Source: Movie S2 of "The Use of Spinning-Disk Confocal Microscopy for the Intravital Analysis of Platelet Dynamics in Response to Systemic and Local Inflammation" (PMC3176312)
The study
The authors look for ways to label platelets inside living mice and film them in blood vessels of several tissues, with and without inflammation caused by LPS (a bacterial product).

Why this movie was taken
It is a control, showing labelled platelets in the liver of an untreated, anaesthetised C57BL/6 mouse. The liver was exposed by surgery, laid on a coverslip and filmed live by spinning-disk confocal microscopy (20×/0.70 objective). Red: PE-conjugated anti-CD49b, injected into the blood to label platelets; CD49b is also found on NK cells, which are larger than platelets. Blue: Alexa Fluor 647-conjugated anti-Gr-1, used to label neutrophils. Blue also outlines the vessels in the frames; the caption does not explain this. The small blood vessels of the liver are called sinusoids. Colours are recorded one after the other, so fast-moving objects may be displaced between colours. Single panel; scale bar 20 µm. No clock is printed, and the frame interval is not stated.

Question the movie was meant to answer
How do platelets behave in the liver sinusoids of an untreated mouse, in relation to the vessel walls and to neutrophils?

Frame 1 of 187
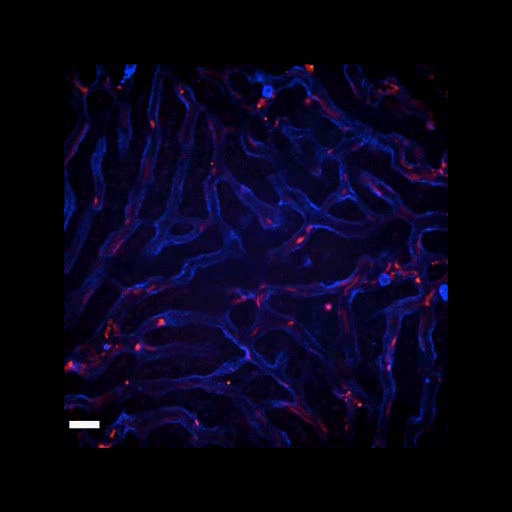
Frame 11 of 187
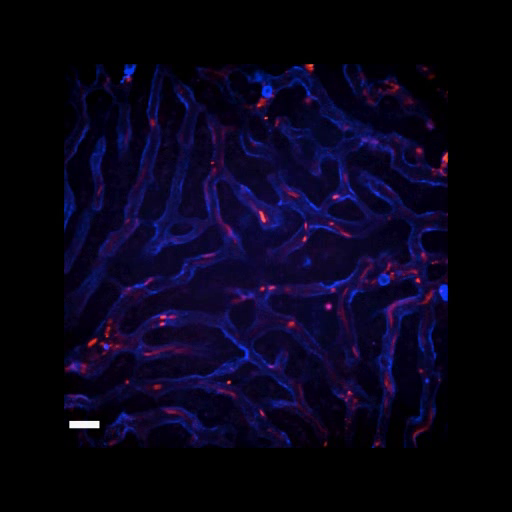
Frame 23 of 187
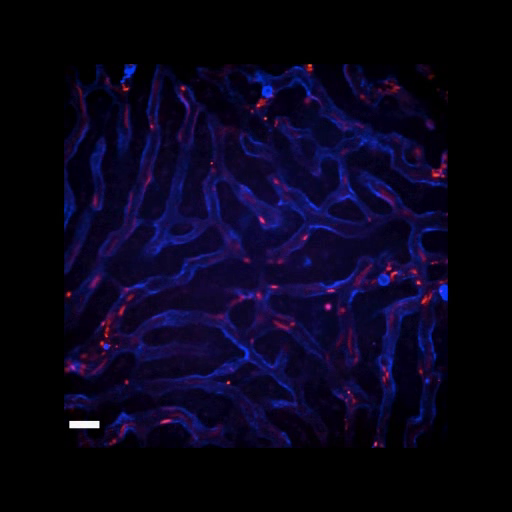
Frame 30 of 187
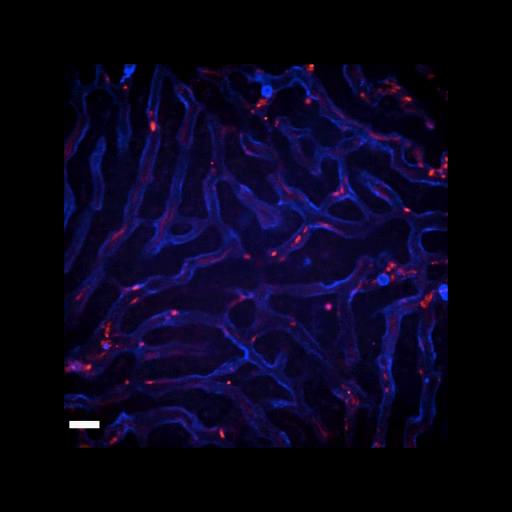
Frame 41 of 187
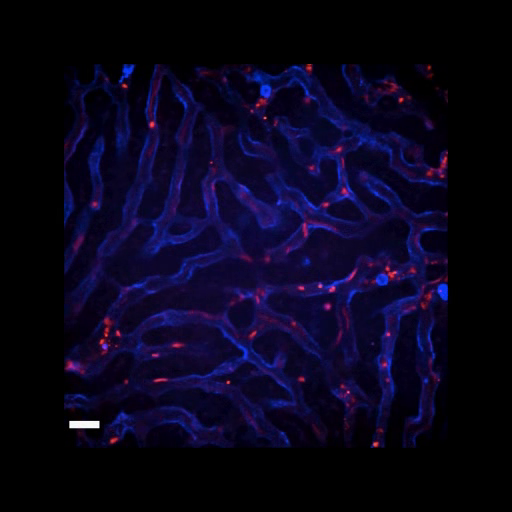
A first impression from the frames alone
Platelet catch site lies at a calibre step in one sinusoid. Seen: the long-lived upper-sinusoid CD49b spot keeps returning after losses (around frames 69, 100, 116-121 and 131), always at the level where the Gr-1-outlined lumen appears to change from narrow to wide. Streaks often extend from it into the wide part (frames 58-59, 110-111, 127, 137), so flow continues past. Spot size varies, largest at frames 27-30 and 148-149. Known: expansions and inlet constrictions create slow zones beside fast flow, where platelets can pause. Inference: vessel geometry, a contractile sinusoid inlet or a Kupffer cell may define the site. The notes report reoccupation; the link to the width change is the added point and is a visual impression.

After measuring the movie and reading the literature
One liver capillary spot repeatedly catches platelets
In one untreated mouse liver, a platelet-sized signal was lost and regained at one fixed point, where a small vessel looks pinched and bent, in 27 of 31 exposures; whether the pinch or an unseen cell on the wall holds the platelets cannot be told from this movie.

In the resting mouse liver, platelets touch vessel walls and mostly move on. The first reader noticed one place in a long sinusoid where a platelet-sized spot kept coming back, and proposed that a change in vessel width sets the site. The tests that would decide this, a Kupffer label and a z-stack there, cannot be run on this movie.

The returning spot is real, as one site in one vessel. The movie contains 31 true exposures. The spot is present in 27 and falls away in four, matching the reader's frames, and it returns within about 1.5 µm. Elsewhere along this vessel red reaches that level in at most 3 exposures. Four other fixed spots do not drop out with it, and three of those fade steadily, while this one climbs back to near saturation. New platelets are the simplest reading, but individual arrivals are not tracked.

The width change is measurable, as a pinch rather than a plain step: 5.4 µm above, 3.7 at the spot, 7.5 below. It is among the narrowest 2% of measurable vessel points. The wall signal halves there, so part of it may be tilt out of the focal plane. Flow direction is unknown.

Whether geometry catches platelets is unsettled. My first test found no link but could not see this pinch, so I withdraw it. A line-profile test that does see it found no link with narrowness but larger steps at returning sites (p=0.014), with many widths spoiled by neutrophils and clutter. A stricter test agreed on steps, but only 3 of 10 returning sites could be measured, including this one. Most pinches, 26 of 36, stay nearly empty. A rule is not shown.

A fixed adhesive patch, probably a Kupffer cell, is my preferred cause at about 50%. The authors' untreated bars show most bound platelets on Kupffer cells. In an LPS-treated movie 60 of 84 persistent spots lie on Kupffer label covering 45% of vessel-or-cell area, which is supportive only. Reviews describe touch-and-go contacts on these cells in healthy liver. No such cell is visible here.

Returning sites were 0 of 15 in the platelet-depleted liver, but only 2 of 59 in the other untreated CD49b movie over 31 exposures.

The source paper reports brief contacts; in the passages and figures opened, neither repeated sites nor calibre appears. This is a clean single example of known behaviour with an untested geometric twist.

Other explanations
1. Geometry (pinch, kink or width step) holds platelets. About 30%, alone or together with a cell. Field-wide results are MIXED.
First mask test: no link (22 hot sites, p=0.34 and 0.87; 9 returning, p=0.33 and 0.56), but it missed this pinch, so this null is withdrawn.
Line profile that finds the pinch: narrowness no link (17 hot sites p=0.78; 9 returning p=0.45), width step larger at hot (4.1 vs 3.1, p=0.012) and returning sites (4.4 vs 3.1, p=0.014); 6 of 9 returning narrow vs 34% of random. Many widths there are implausibly small (1.4 µm) and lie by neutrophils or clutter.
Stricter two-wall profile: only 5 of 25 hot and 3 of 10 returning sites are measurable. Steps are larger (1.56 and 1.79 vs 1.31, p=0.003 and 0.009), but narrow ones are 2 of 5 and 2 of 3 vs 11% (p=0.10 and 0.035), this site included; away from Gr-1 cells 1 of 2 (p=0.21). Of 36 pinches, 7 are occupied and 26 nearly empty, against 8% occupancy at other points with a different window. Random points are not independent and many tests were run. So geometry is neither shown nor excluded; most pinches do not catch.

2. Tilt through the focal plane makes the width change. FOR: wall signal halves; no right-side streaks at s=60 against about 10% below. AGAINST: median lumen red is continuous. About 30% as a contributor; compatible with either cause.

3. One object (internalised label, NK cell) moving in z. AGAINST: loss to 44 while other spots stay; renewal against bleaching; smaller than NK cells in Fig. S2. About 12%.

4. Contractile inlet. Wall profile does not differ between occupied and empty exposures, but only 2-4 are empty. About 5%.

5. Chance passing platelets: not supported, at most 3 of 31 elsewhere on this vessel.

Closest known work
Nearest opened: PMC8976409 (review), reporting Kubes-lab work on continual platelet 'touch-and-go' (GPIb with VWF) on Kupffer cells in basal sinusoids. Same: repeated transient contact in healthy liver. Left as new: return to one measured point, 27 of 31 exposures, in an apparent pinch.
PMC6797619 (review, opened): same behaviour, citing Wong et al. 2013; that primary paper (PMC4972575) could not be opened.
PMC3176312 (source, opened): brief touch-down in untreated liver; no repeated site or calibre found.
PMC3806794, PMC6627598, PMC8671278 (search results only): platelets at stenosed or curved channels, experimental or simulated, not liver.
PMC1550823 (search result only): platelet adherence in rat liver in sepsis.

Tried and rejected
Fixed label, bleaching and focus: tested with four other fixed spots; do not explain the losses. Chance passing platelets: tested on the same vessel; not supported. Bar in exposure 12 as the released spot: rejected on size and brightness. Wall change with occupancy: none seen, underpowered.
Geometry: four rounds. A check (failed at the statistics) and a check gave a null with a mask blind to the pinch, now withdrawn. A check passed the known-case check but its widths are unreliable in clutter and its 98-126 'pinches' are mostly noise. A check is cleaner but leaves 5 hot and 3 returning sites. Positive step results (p=0.002 to 0.039) are uncorrected, use non-independent points and include the site that prompted the test.
Weak comparisons: S1 by magnification, S9 because only about a fifth of platelets are YFP+, S11 because it is LPS-treated. My earlier 24%-of-field Kupffer comparison was unfair, as platelets are confined to vessels, and is replaced in a check.

